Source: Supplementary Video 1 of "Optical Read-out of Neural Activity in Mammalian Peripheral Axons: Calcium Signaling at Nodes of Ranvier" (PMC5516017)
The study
The authors remove the sciatic nerve and its tibial branch from adult wild-type mice, load the axons from the cut tibial end with dye, stimulate the sciatic end electrically with a suction electrode, and ask whether calcium-dependent fluorescence in axons can report action potentials.

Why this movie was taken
It is the basic example of a recording from one axon at a node of Ranvier, with a burst of 50 action potentials at 100 Hz (about half a second) delivered during the movie. Axons contain Calcium Green-1 dextran (brighter when calcium rises); a calcium-insensitive Rhodamine-B dextran was also loaded to label axons. The movie presumably shows the Calcium Green-1 channel in false colour; the colour scale is not explained. Spinning-disk confocal, 63X objective. The paper gives 12-20 frames per second for such recordings; the exact rate here and the stimulus frame are not stated. Scale bar 4 µm. The node's position is not labelled.

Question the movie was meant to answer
Does fluorescence in the axon change around the burst, and if so where, when and for how long?

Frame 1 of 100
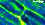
These are peripheral axons in an excised mouse nerve. In a myelinated axon, Schwann-cell myelin insulates the internodes, and action potentials are regenerated at nodes of Ranvier, short gaps rich in voltage-gated sodium channels. Each spike is over in about a millisecond, far faster than a frame, but it can let in a little calcium, through calcium channels or possibly other routes such as reversed sodium-calcium exchange. Pumps, exchangers, buffers and mitochondria then bring calcium back down more slowly. Fifty spikes at 100 Hz should therefore let calcium add up into a rise that Calcium Green-1 can report, and the experiment asks whether it does so near the node.

For now the dye gives a patchy baseline. Thin, oblique processes about a micrometre wide stand out from darker surroundings, which probably include myelin and unloaded fibres. One process bends and broadens into the brightest stretch at the lower edge, and a fainter bridge seems to join it to a neighbour. A node normally narrows the axon, so the bend or bridge could be nodal, but neither can be assigned from this frame. Resting Calcium Green-1 also fluoresces, so brighter stretches may simply hold more dye or thicker axoplasm. The axons are probably at rest, though one frame cannot prove it.

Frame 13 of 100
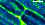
The axons show no sign of a calcium rise yet. The bent process, its broad lower stretch and the neighbouring branch keep their shape while their Calcium Green-1 signal flickers and slowly declines. At the paper's frame rates this interval covers about 0.6 to 1 s, long enough to contain the whole burst. Fifty spikes should make calcium climb over several successive frames and then decay as pumps and exchangers clear it, so the burst has probably not begun, although a response too small to see here is not excluded.

The slow decline is shared by bright axons, faint axons and the unloaded-looking surroundings alike. Calcium clearance after earlier activity would lower individual axons, each by its own amount, so photobleaching is the likelier cause, and the steady sharpness gives no support for a focus shift. Rhodamine-B would help separate these explanations. A falling baseline would make a later calcium rise look smaller and its recovery faster.

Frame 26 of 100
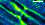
The middle axon is now loading with calcium, almost certainly because the burst has begun. Its Calcium Green-1 signal stays at its fading baseline through frame 21, then jumps at frame 22 and climbs through 26, about 0.2 to 0.4 s at the paper's rates. That fits calcium from successive spikes adding up faster than it is cleared. The neighbouring axons do not show this rise, which argues against a focus shift or lamp change; at most the bend of the nearer one brightens slightly, perhaps from stray light. They may not have fired, or their nodes may lie elsewhere.

Calcium appears first at the bead in the apparent bridge, which belongs at least partly to this axon, and in the thin link between the bead and the upper stretch. From there it spreads both ways: places about 4 µm to either side reach half of their own maximum some two to three frames (0.1 to 0.25 s) later. By 24 to 25 the link and bead have stopped climbing while the outer parts still gain. Spikes would cross this distance in microseconds, so the lag is not conduction. Calcium most likely enters around the link and bead and diffuses into the axoplasm on both sides. The link is also dimmer and looks thinner than the upper stretch, as expected at a node: nodal constrictions in mouse sciatic axons carry the sodium-channel cluster (PMC11544082). This is the best candidate for the node, though no nodal marker is shown.

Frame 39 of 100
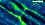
The middle axon has stopped gaining calcium and is now clearing it. Calcium Green-1 summed along the axon is highest at about frames 25 to 27, drops noticeably by 30, then declines more slowly. The rise therefore lasted about 0.2 to 0.5 s at the paper's rates. That matches the half-second burst at the slower frame rates. At the faster ones, calcium began to fall before the fiftieth spike, which could mean that clearance overtook entry or that the axon failed to follow every stimulus; the movie cannot tell these apart. The neighbouring axons show only slow fading, so bleaching or focus drift alone cannot explain the response.

The link and bead are already falling while the outermost parts on both sides peak, at about 27 to 29. A centre that empties as its flanks still fill is what diffusion from a nodal entry site predicts. Around the bead, about half of the rise is gone by 31 to 33. The wider upper stretch recovers more slowly and holds roughly half of its gain at 39, whereas the far stretch beyond the bead fades toward its surroundings but is still above its pre-burst level. A wider stretch has less membrane for each unit of volume, so its pumps and exchangers would probably take longer; mitochondrial uptake may also differ between the two sides. The bead, already bright at rest, persists.

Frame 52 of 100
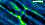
The middle axon is still bringing its calcium down, now in the slow tail of recovery. Its upper stretch keeps a raised Calcium Green-1 signal into the mid-40s, then weakens and narrows, with the outer end dimming most by 52. The stretch beyond the bead sinks close to its surroundings. No second rise appears, so there is no sign of further firing. By now about 1.2 to 2.1 s have passed since the peak at the paper's rates, far longer than the burst. Calcium Green-1 releases calcium within milliseconds, so the tail probably reflects slow extrusion and mitochondrial handling, perhaps prolonged by the dye's own buffering.

From about frame 45 to 47 the link between the upper stretch and the bead falls back to its dim resting level. It is where calcium first appeared, and it has little signal at rest, so a thin nodal segment holding little dye would look like this. The bead flickers but persists, as it did at rest, so its brightness probably owes more to dye than to lingering calcium. The neighbouring axons and the surroundings keep fading together, as they did before the burst. Bleaching therefore contributes to this tail, and its length is not a pure clearance time.

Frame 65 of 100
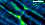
The middle axon has almost finished recovering and is probably near resting calcium, some 1.9 to 3.2 s after the peak at the paper's rates. Calcium Green-1 in its upper stretch weakens only a little more by frame 65, and the stretch beyond the bead stays close to its surroundings. Any remaining clearance is now too slow to separate from flicker and from the fading shared by all the axons. The upper stretch and the link brighten briefly at 61, but the neighbouring axon's bend looks brighter too and none of them climbs over successive frames, so this is probably shared noise, not renewed firing.

The bead weakens slightly, at much the same pace as the bent axon, which never responded. Bleaching is enough to explain that, so its dimming need not be a last loss of calcium. The link stays faint apart from the flicker at 61, as expected of a thin segment near the detection limit. The bent axon still shows no matching response.

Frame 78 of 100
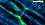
The middle axon stays quiet and close to rest, with no second calcium rise some 2.6 to 4.3 s after the peak at the paper's rates. Calcium Green-1 in its upper stretch thins slightly and remains strongest toward the bead, while the stretch beyond the bead only flickers near its surroundings. Most of the burst's calcium has therefore been cleared. The upper stretch is still easy to see, so a small residue, held up by slow extrusion or mitochondrial release, cannot be excluded; resting dye fluorescence could look the same.

The bead weakens a little further by 78, but the bent axon, the other neighbour and the surroundings lose signal over the same frames. A decline shared by axons that did not respond is best explained by bleaching, so it says little about calcium. None of the neighbours shows a sustained build-up, so there is no sign that they fired late.

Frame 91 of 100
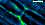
The middle axon stays at or near rest, with no new calcium build-up through about 3.2 to 5.3 s after the peak at the paper's rates. Calcium Green-1 in its upper stretch is a little weaker and narrower by 91, and the stretch beyond the bead sinks further toward its surroundings. A last trace of calcium may still be leaving, but all parts of the bent axon, which never showed a matching response, also dim. Bleaching therefore probably accounts for most of this, and the late fading should not be read as clearance alone.

The bead and the neighbouring axon's bend each brighten slightly around 79 to 81 and soon fall back. Spikes at 100 Hz would have built calcium up over successive frames, as they did during the burst, so this is probably noise. Over the whole interval the bead follows the shared decline, which again points to bleaching of its dye rather than residual clearance.

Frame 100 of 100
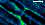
The middle axon ends the movie at or near resting calcium, about 3.7 to 6.1 s after the peak at the paper's rates, with no second build-up. Calcium Green-1 in its upper stretch is no weaker than at frame 91, while the bead and the stretch beyond it flicker without a trend. Calcium entry and clearance are probably back in balance, though a small residue could still hide in the noise. The outer part of the bent axon only flickers around its level at 91. It remains far dimmer than at the start, as do all the axons and their surroundings, while the structures stay in place and equally sharp, so bleaching is the likeliest reason.

Overall, one axon shows a single calcium rise lasting about 0.2 to 0.5 s, then a quick partial fall and a slower tail. This fits summed entry during a spike train, but individual spikes are not resolved. The neighbours may not have fired, or may lack calcium entry here. The rise began at the thin link and bead and spread along the axon on both sides, so that segment is probably the node, although no nodal marker confirms it.

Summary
Myelinated axons regenerate spikes at nodes of Ranvier. Repeated spikes can admit calcium faster than pumps, exchangers and mitochondria remove it, and Calcium Green-1 reports the accumulation. Times assume 12-20 frames per second. For about the first second, the axons show no calcium rise. At frame 22 (1.05-1.75 s), calcium appears at the bead and thin link of the middle axon, then spreads to both sides, covering most of the visible axon, at least 10 µm, by frame 27. The axon as a whole peaks around frames 25-27 (1.2-2.2 s). The rise lasts 0.2-0.5 s, so summed entry during the half-second spike train is the likely cause. Calcium then falls noticeably by frame 30 and more slowly afterwards. The far stretch fades toward its surroundings during the 30s and 40s, while the wider upper stretch declines through about 52-65. No second build-up follows through frame 100 (5-8 s). Throughout, all axons and their surroundings lose signal together without moving or blurring: bleaching probably adds to the tail, so its length is not a pure clearance time.

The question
Largely answered. Fluorescence clearly changes in one axon: it is at baseline in frame 21, raised at the link and bead in 22, and bright along the upper stretch, bead and far stretch in 26; frame 52 shows recovery. The rise begins at 22, peaks at 25-27 and largely reverses within a few seconds, with the upper stretch recovering last. The neighbours show no matching rise, which argues against a shared focus or lamp artefact. The link to the burst rests on the shape and duration of the rise, because the stimulus frame is not marked. The link and bead are the probable node, because calcium appears there first and spreads both ways, but no nodal marker is shown. Single spikes are not resolved, the false-colour scale prevents a true measure of amplitude, and bleaching obscures when recovery ends.

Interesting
1. Only one of three bright axons responds clearly. The neighbours may have higher thresholds, be damaged, or lack calcium entry here. The difference is fairly certain, its cause is not. Raise the stimulus strength, record compound action potentials, and image along each axon with Rhodamine-B as a reference.

2. Calcium starts in a segment a few micrometres long and reaches half-maximum about 4 µm away on either side two to three frames later. Diffusion from nodal entry is likely. The spread is on the fast side for buffered calcium (a cortical-node model uses 14 µm²/s, PMC12440785), so some entry along the flanking axon, or dye saturation at the centre, may contribute. Image line scans at higher speed with a low-affinity dye, then stain for nodal sodium channels and paranodal Caspr.

3. Recovery has a quick fall and a slow tail, and is slower in the wide upper stretch. Diffusion away from the entry site could give the quick fall; a smaller membrane-to-volume ratio, mitochondrial release, slow extrusion or dye buffering could prolong the tail, while bleaching distorts it. Two phases are moderately likely. Correct with unstimulated recordings, vary dye concentration, and block mitochondrial uptake or sodium-calcium exchange.

